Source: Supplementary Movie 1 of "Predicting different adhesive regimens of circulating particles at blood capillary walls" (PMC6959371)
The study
The authors build a computer model (lattice Boltzmann-immersed boundary) of how particles carried by flow interact with a blood vessel wall through ligand-receptor bonds, and compare it with tumour cells in a microfluidic chip.

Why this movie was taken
It is part of the experimental comparison. A single PDMS channel bonded to glass (210 µm wide, 42 µm high, 2.7 cm long) was coated with fibronectin and lined with a confluent monolayer of human umbilical vein endothelial cells (HUVECs). HCT-15 human colorectal tumour cells (diameter about 15 ± 3 µm) were then injected by syringe pump at 100 nL/min (mean flow velocity about 189 µm/s). Bright field, ×10, one panel, no colour marker; the channel is the horizontal band seen from above. The printed clock runs from 0 to about 15 min 41 s, roughly 2 s per distinct frame. The bar in the frames is labelled 100 µm; the caption says 250 µm, but the channel width fits the printed label.

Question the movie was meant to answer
How do tumour cells introduced by flow behave over the endothelial monolayer?

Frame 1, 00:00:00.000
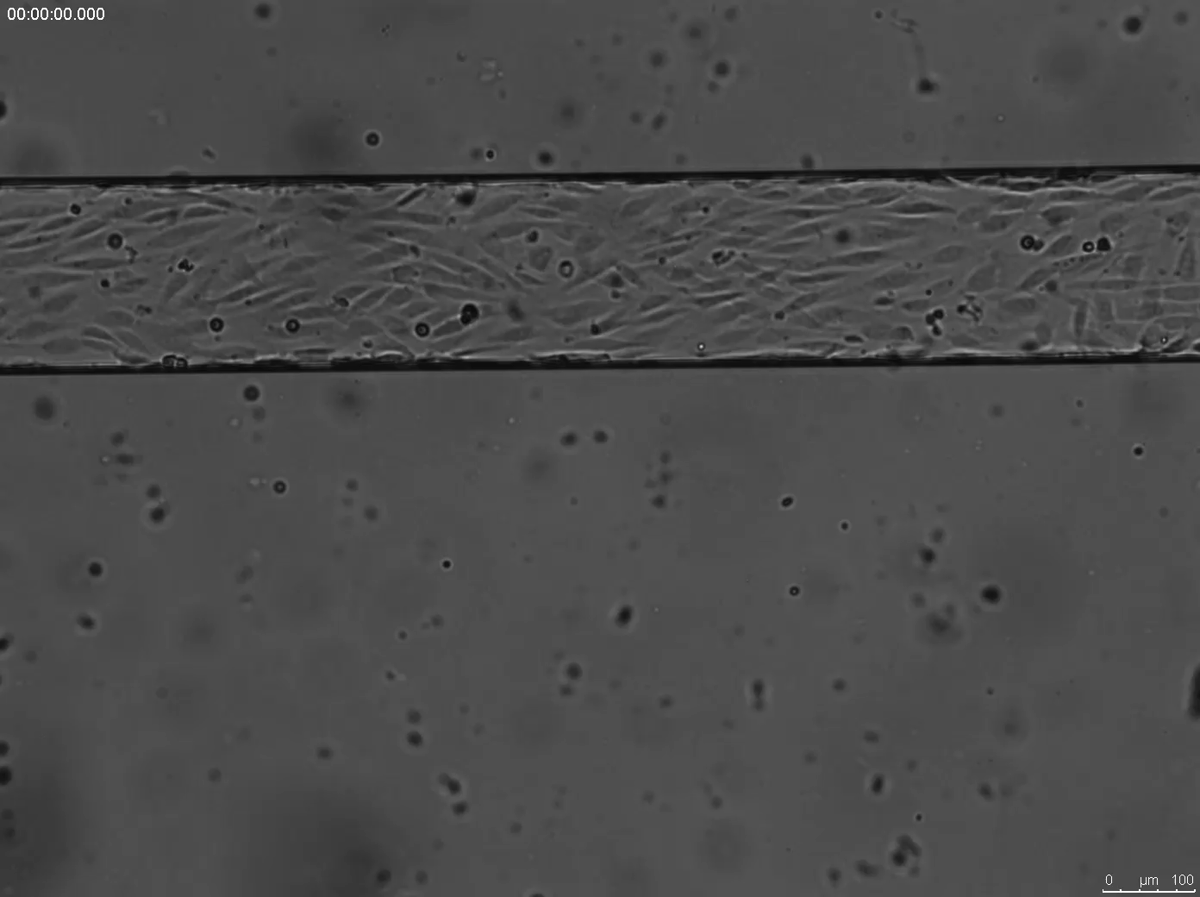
A layer of human endothelial cells lines this channel, standing in for the inner wall of a small vessel, and tumour cells are sent over it in flow. In vessels, a circulating tumour cell is held when bonds between its surface ligands and endothelial receptors form faster than flow breaks them; otherwise it rolls or washes past. ICAM-1 is a likelier receptor here than E-selectin unless the HUVECs were activated: resting HUVECs carried ICAM-1 but no E-selectin, and at about 0.025 Pa nine other tumour lines barely rolled or tethered on them (PMC10560084). Fibronectin under the endothelium could offer integrin-binding sites wherever gaps open. The given flow implies a wall shear stress of only about 0.03 Pa, below typical venous values, which should favour capture.

At the start the HUVECs look spread and close to confluent: thin, spindle-shaped cells lie side by side, mostly along the channel, with some turned crosswise near one end. Confinement by the side walls or earlier flow could have aligned them; bright field cannot show whether their junctions are sealed. Over them sit rounded, sharply outlined bodies about 15 µm across, the size expected of HCT-15 cells, several single and some clustered with smaller debris. Some may be rounded endothelial cells, or dirt on the chip like the specks outside the channel. One frame cannot tell bound cells from drifting ones; at mean flow speed, a free cell would cross this field in about 7 s.

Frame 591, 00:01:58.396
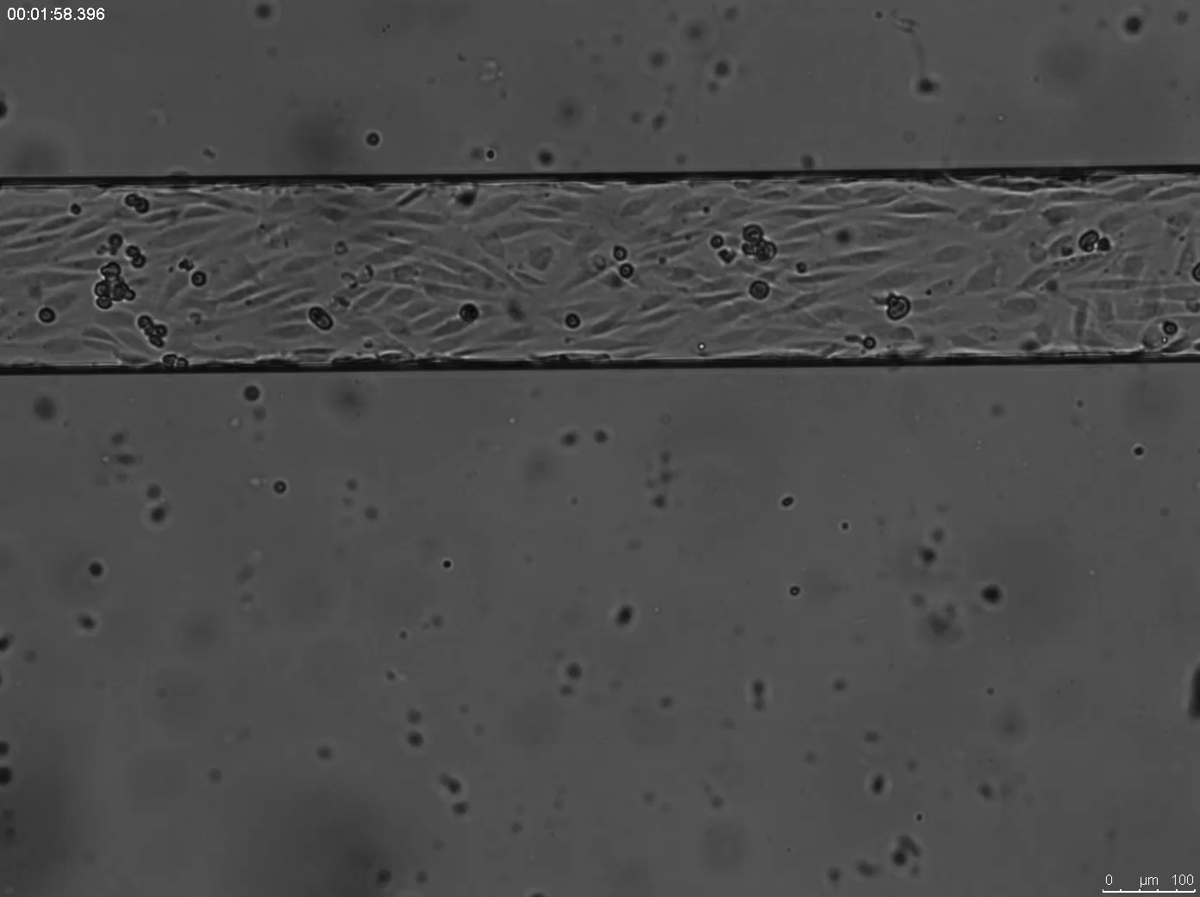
Tumour cells are now entering the channel in numbers and passing over the endothelium at two very different paces. They travel from the end where some HUVECs lie crosswise toward the opposite end. In the first 5 s one cell with a small companion covered about 160 and then 230 µm/s, close to the stated flow, while two or three rounded cells near a side wall shifted by only 3-8 µm/s. These gathered by about 0:50 into a group of four that has stayed at nearly the same place for over a minute. A free cell skimming this wall should move at about 100 µm/s, so with flow near nominal the wall itself is braking the slow cells, probably through short-lived ligand-receptor bonds; friction on the bumpy endothelium is the main alternative.

Larger aggregates arrive later, and by now one of several cells lies beside the held group. It may be attached or in transit, and cell-cell adhesion could be adding to capture there. A single dark body midway has not moved, whether a held cell or debris. The endothelial layer keeps its shape and alignment, with no gap opening visibly.

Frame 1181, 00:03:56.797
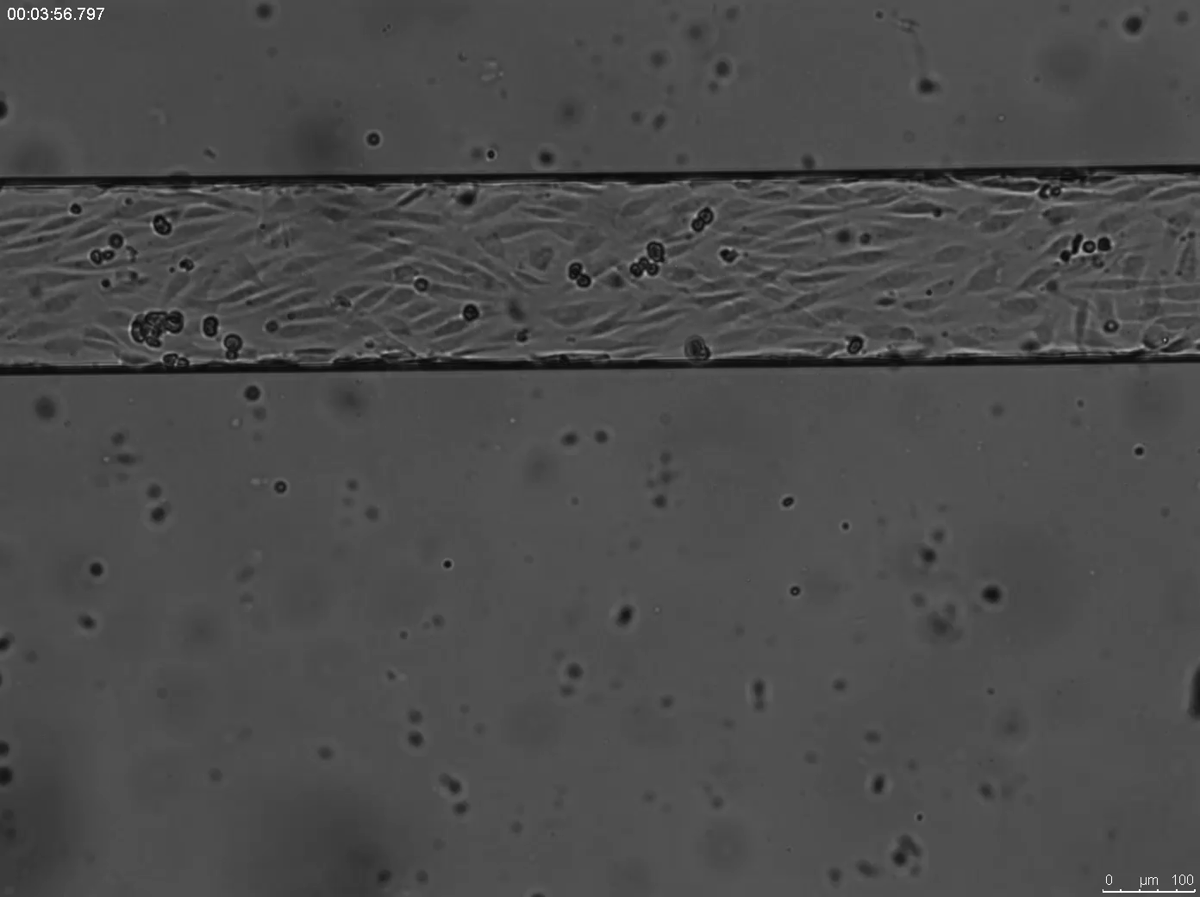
The endothelium now holds a small minority of tumour cells while most of the stream keeps passing. The group near the side wall stayed put for the whole two minutes and grew from about four cells to a clump of seven or eight. A pair joined at about 2:15, and the clearest gain came between about 3:17 and 3:36, when cells that had drawn up on its upstream side became part of it. Tumour cells therefore seem to catch on cells already held, probably through homotypic adhesion such as E-cadherin, although simple lodging behind the clump could also contribute.

Two other footholds formed. A pair lodged by about 2:16 beside a cell fixed since the start, farther downstream and toward the opposite wall; a single cell midway crept at about 0.3 µm/s from 2:14 and stopped by 3:34. Other contacts were brief: one cell crept past the fixed dark body for about 30 s, and the large aggregate beside the held group was gone within 7 s.

From about 3:46 to 3:51 the unheld cells all moved upstream together, some by about 75 µm, so the flow itself briefly reversed. The clump, the new pair and the midway cell stayed in place, which shows they are anchored while creeping cells still follow the fluid. The endothelial layer shows no retraction, and no tumour cell visibly spreads or crosses it.

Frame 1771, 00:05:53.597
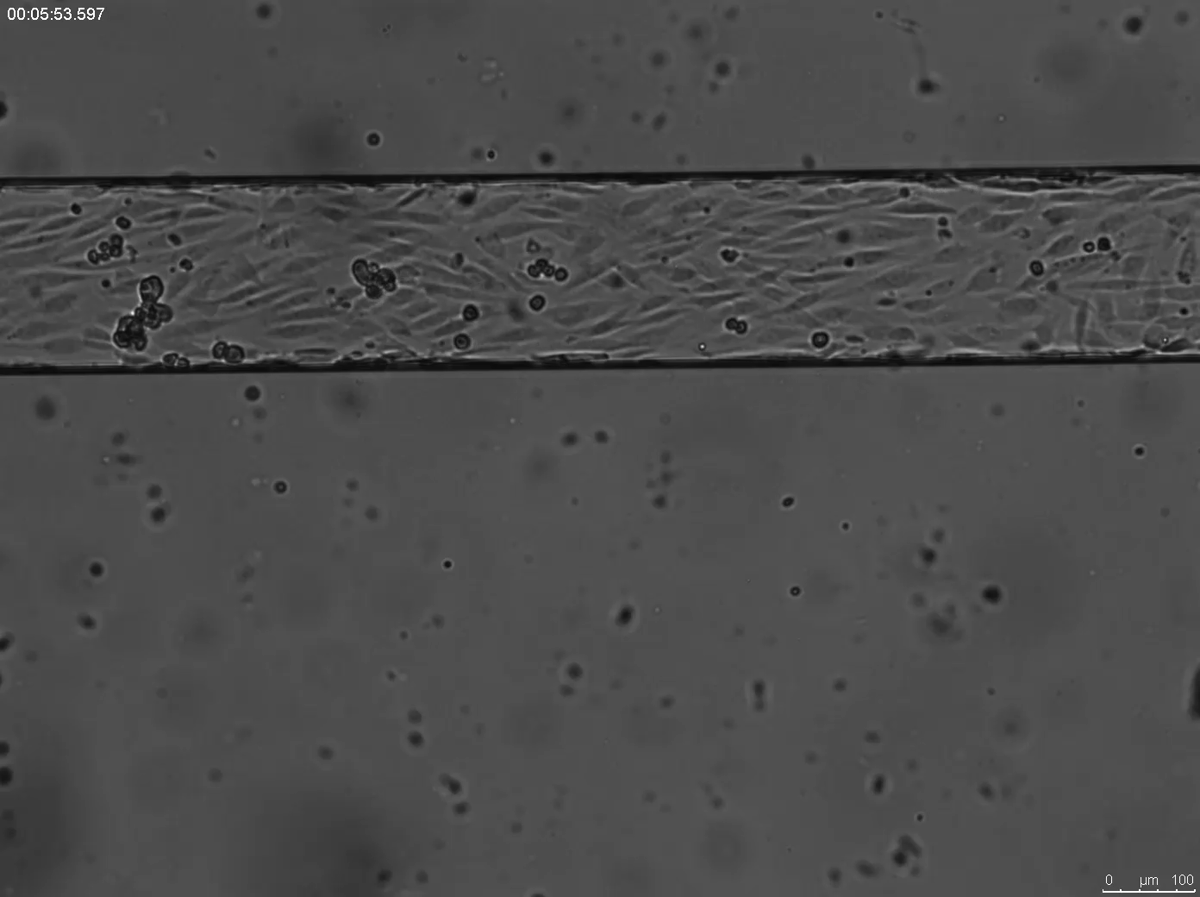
The arrested clump is still recruiting tumour cells, now in larger steps and toward mid-channel. It held about the same size until roughly 5:15, then at about 5:34 a small aggregate lodged on its upstream, inner side and was still there 20 s later. The clump now has around a dozen cells and spans over a third of the channel width. This strengthens the idea that held cells catch others, by cell-cell adhesion or simple obstruction. Its core slipped about 15 µm downstream between 5:10 and 5:25, before the new load arrived, so its few bonds to the wall were already yielding.

The midway cell also became a foothold: three cells drifted onto it by 4:45. The four slid together by almost 30 µm at 5:11, then crept at about 0.3 µm/s. Such creep fits bonds breaking and re-forming, though friction on the bumpy endothelium could mimic it. A trio farther downstream, toward the opposite wall, stayed held and gained a neighbour or two.

Between 4:49 and 4:54 the flow reversed again, carrying loose cells and aggregates upstream, one by nearly 200 µm. The clump and midway group moved by only a few micrometres, so both are held. Most other cells still pass. The HUVECs show no retraction, and no tumour cell clearly spreads or crosses.

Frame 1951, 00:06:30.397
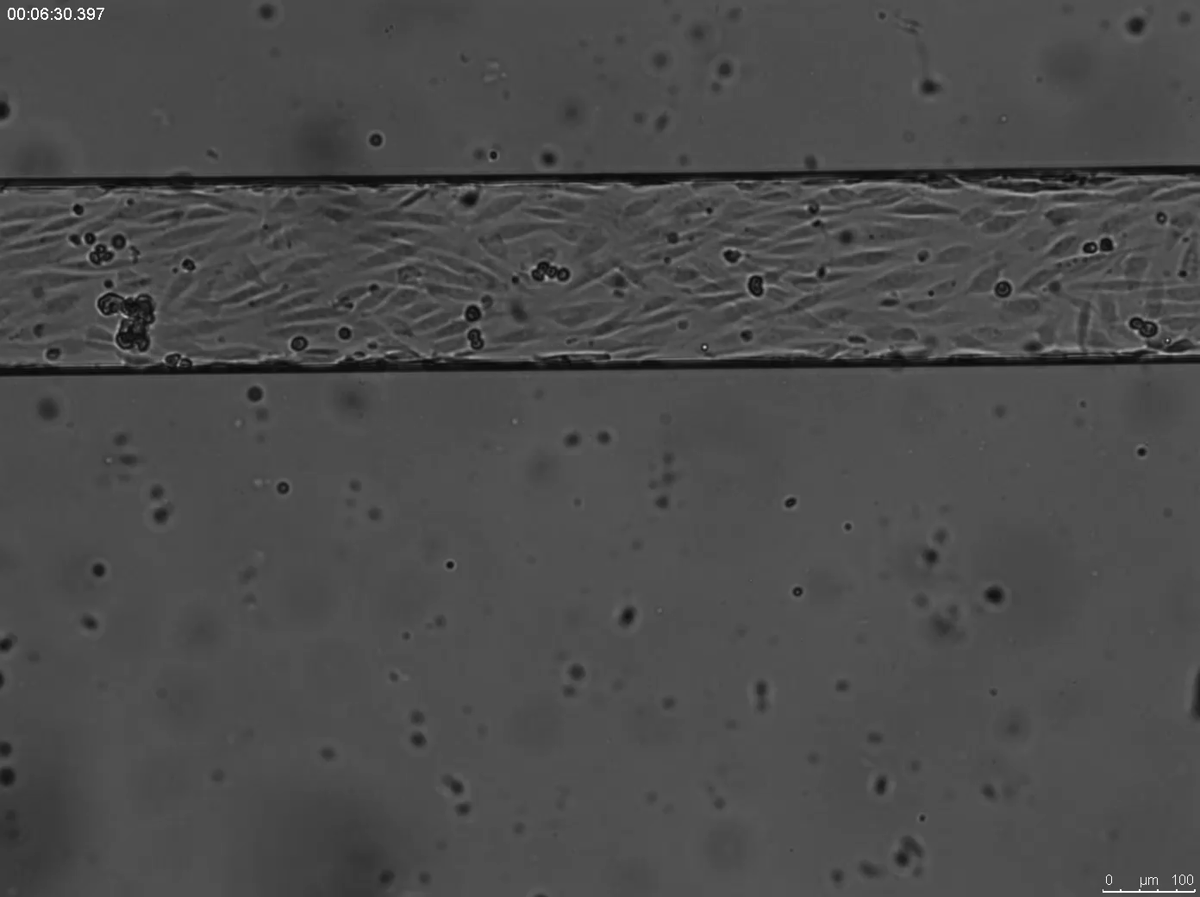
The arrested clump is bending under flow while its base holds, so drag is acting through cell-cell contacts on a fixed anchor. Its mid-channel arm began to lean as a large aggregate swept past, leaned downstream over about 13 s, held nearly steady until 6:24, then folded further downstream by 6:30; the tip moved roughly 50 µm while the core near the side wall barely shifted. Since no piece visibly detached, the tumour cells are gripping each other firmly, probably through E-cadherin, with few or no endothelial bonds under the arm. Growth has paused. The passing aggregate averaged about 60 µm/s over 6 s but covered its last stretch, past the clump, at about 160 µm/s, so proximity does not ensure capture.

The four-cell group midway has stopped creeping and now looks held, and a single cell well upstream has slowed to about 1 µm/s or less since 6:26. The pair far upstream is still where it was at the start. Beside the downstream group, one cell stayed about 20 s, then was gone by 6:30, consistent with weak, reversible bonds. The HUVECs show no visible response.

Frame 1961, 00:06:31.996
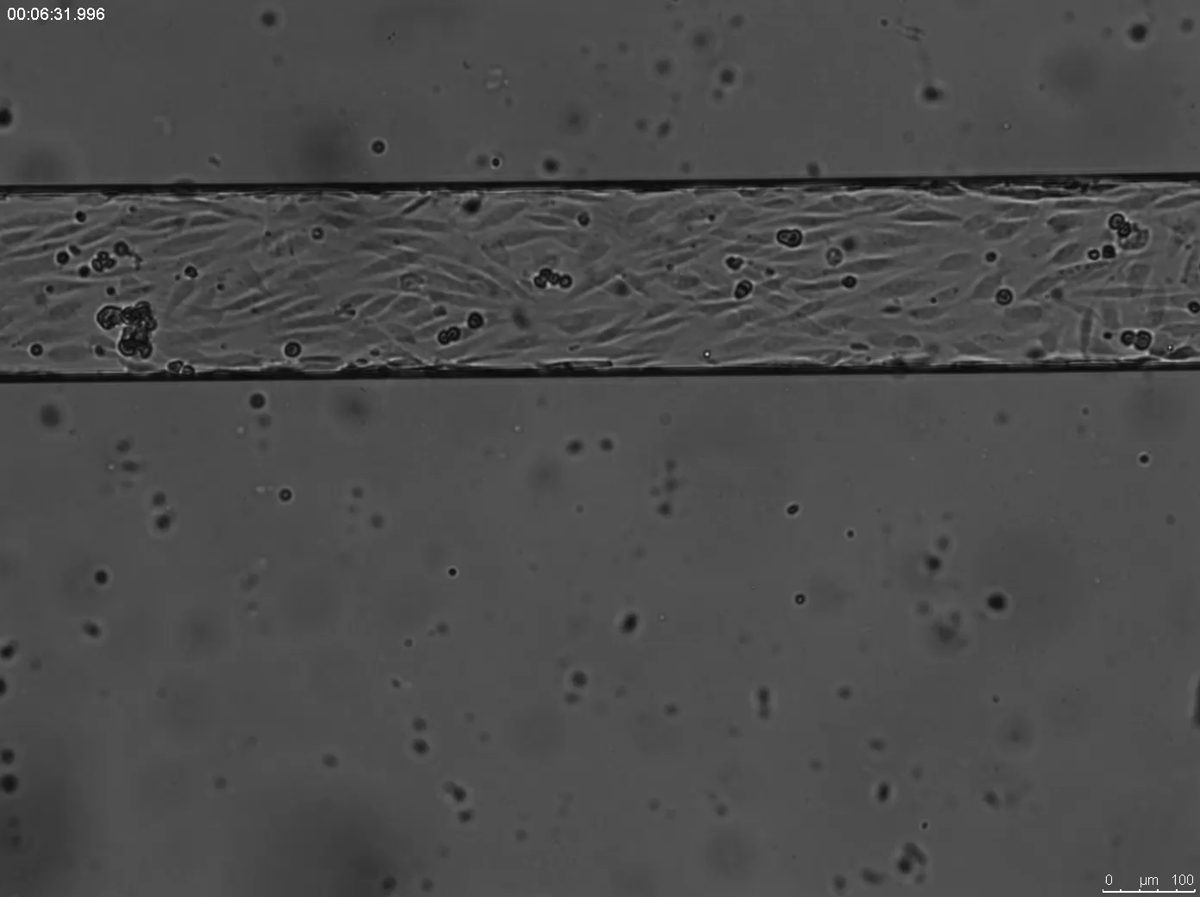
The tumour cells now sort into held, slowed and freely carried groups, even over 1.6 s. The clump, the midway four-cell group, the downstream group and the far-upstream pair hold station against the endothelium once a small jump of the whole field is discounted. Three other doublets, if they are the same ones, sit only about 10-30 µm farther downstream, and at least two have turned. This fits tumbling along the wall at about 6-20 µm/s with short-lived bonds, though friction could do the same.

Most unheld cells have been replaced. A doublet now in mid-field must have covered some 390 µm or more, implying over 200 µm/s. Flow therefore appears close to nominal, so slow pumping does not explain the braking here.

A new group passes or pauses beside the far-upstream pair. It includes a pale, granular body, perhaps a damaged cell or one out of focus. The HUVECs show no visible response.

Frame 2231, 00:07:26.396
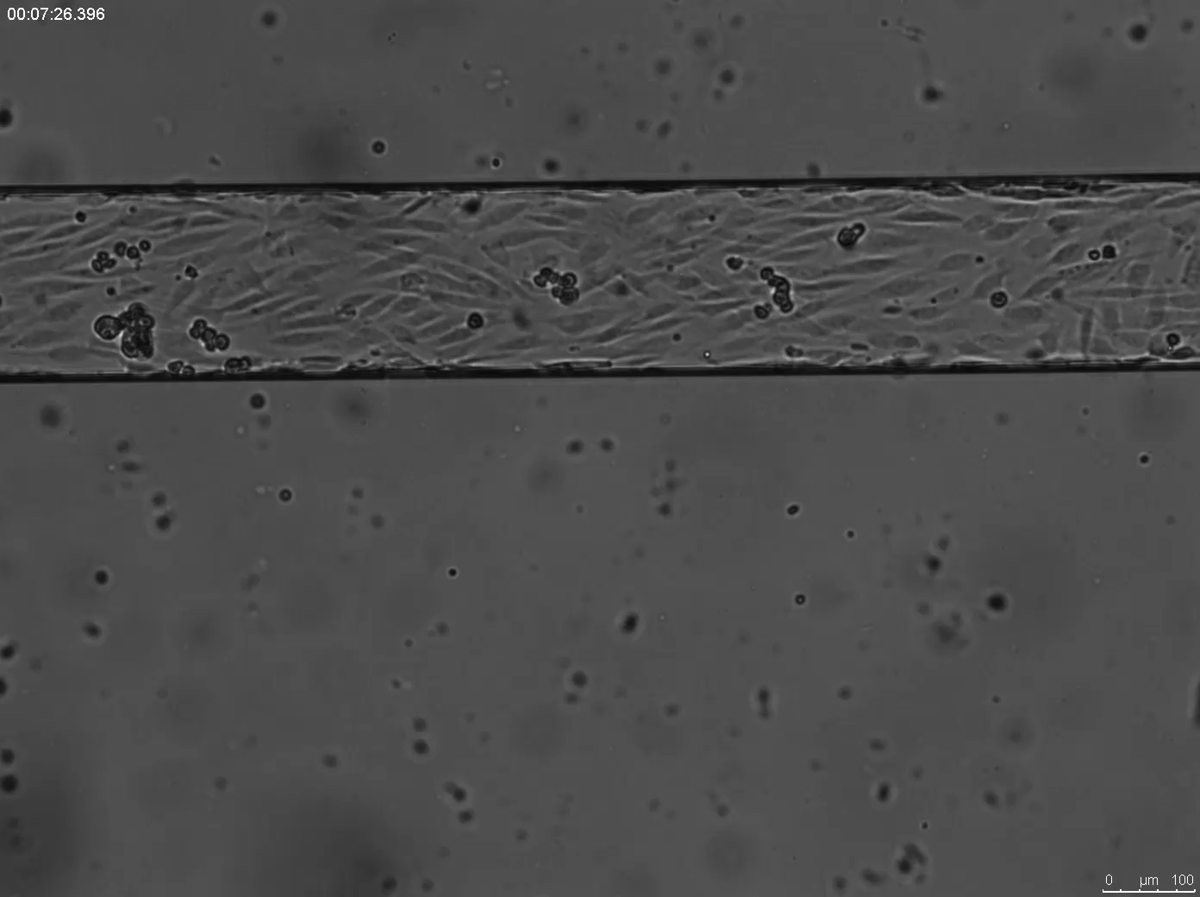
Tumour-cell capture is spreading along the endothelium, with new groups now held upstream of the original clump. The midway four-cell group roughly doubled: one aggregate seen there at 6:49 was gone by 6:53, but another drew up on its upstream side and was joined by 7:08, staying since. Another group of four or five cells, assembled from smaller ones that met near the wall, settled about 80 µm upstream of the clump by 7:08. The clump itself kept its place without clear growth.

Flow then reversed briefly, from about 7:17 to 7:22, and sorted held cells from loose ones. A chain of five or six cells was carried roughly 140 µm upstream and then back, and a doublet that had advanced at about 7 µm/s until 7:15 went back about 25 µm before resuming. Neither was braking to arrest; their net progress was small because the fluid changed direction. The midway group and the far-upstream pair did not follow, and a single cell held upstream gave by only about 4 µm.

Contact often fails: a cell touching a held single cell had left within ten seconds, and several aggregates passed the far-upstream pair. The HUVECs show no visible retraction.

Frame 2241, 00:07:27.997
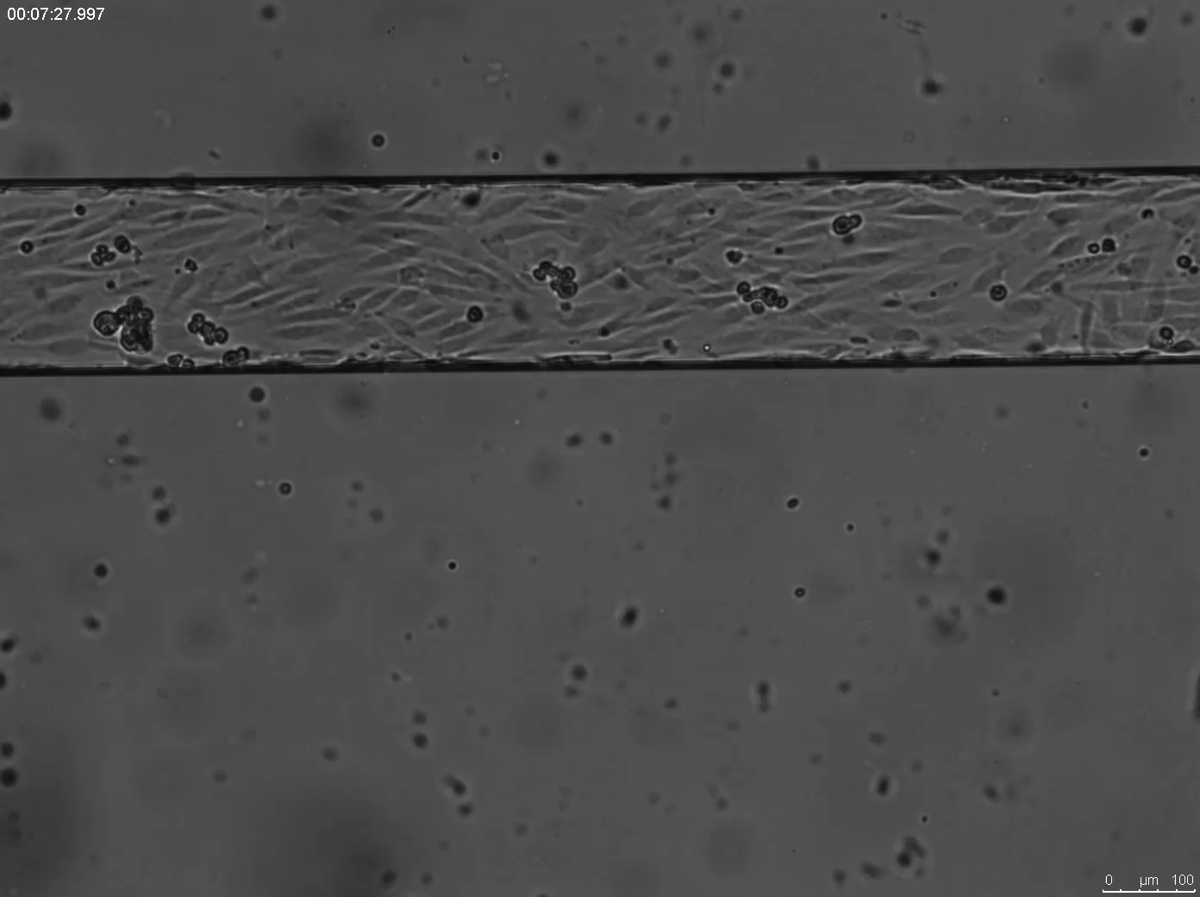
A loosely held tumour-cell aggregate upstream turns as it moves with the flow. The chain of about five or six cells lay across the channel at 7:26 and has swung nearly parallel to it. Its mid-channel end moved about 30-35 µm downstream (roughly 20 µm/s) while the opposite end shifted only a few micrometres. It had been travelling at about 27 µm/s just before, so one end has probably caught briefly on the endothelium, by a few bonds or by snagging, and the rest swings about it, held together by cell-cell adhesion; ordinary tumbling could look similar over one interval. It has closed onto the cell beside it without visibly breaking up. Lying along the flow should reduce drag on any tether.

The nearby doublet turned and slipped about 5 µm (about 3 µm/s), so it is not firmly arrested.

Beside the downstream trio, the adjoining cells rearranged and at least one is gone, as expected of weak contacts. The original clump and midway group hold, and the HUVECs show no visible response.

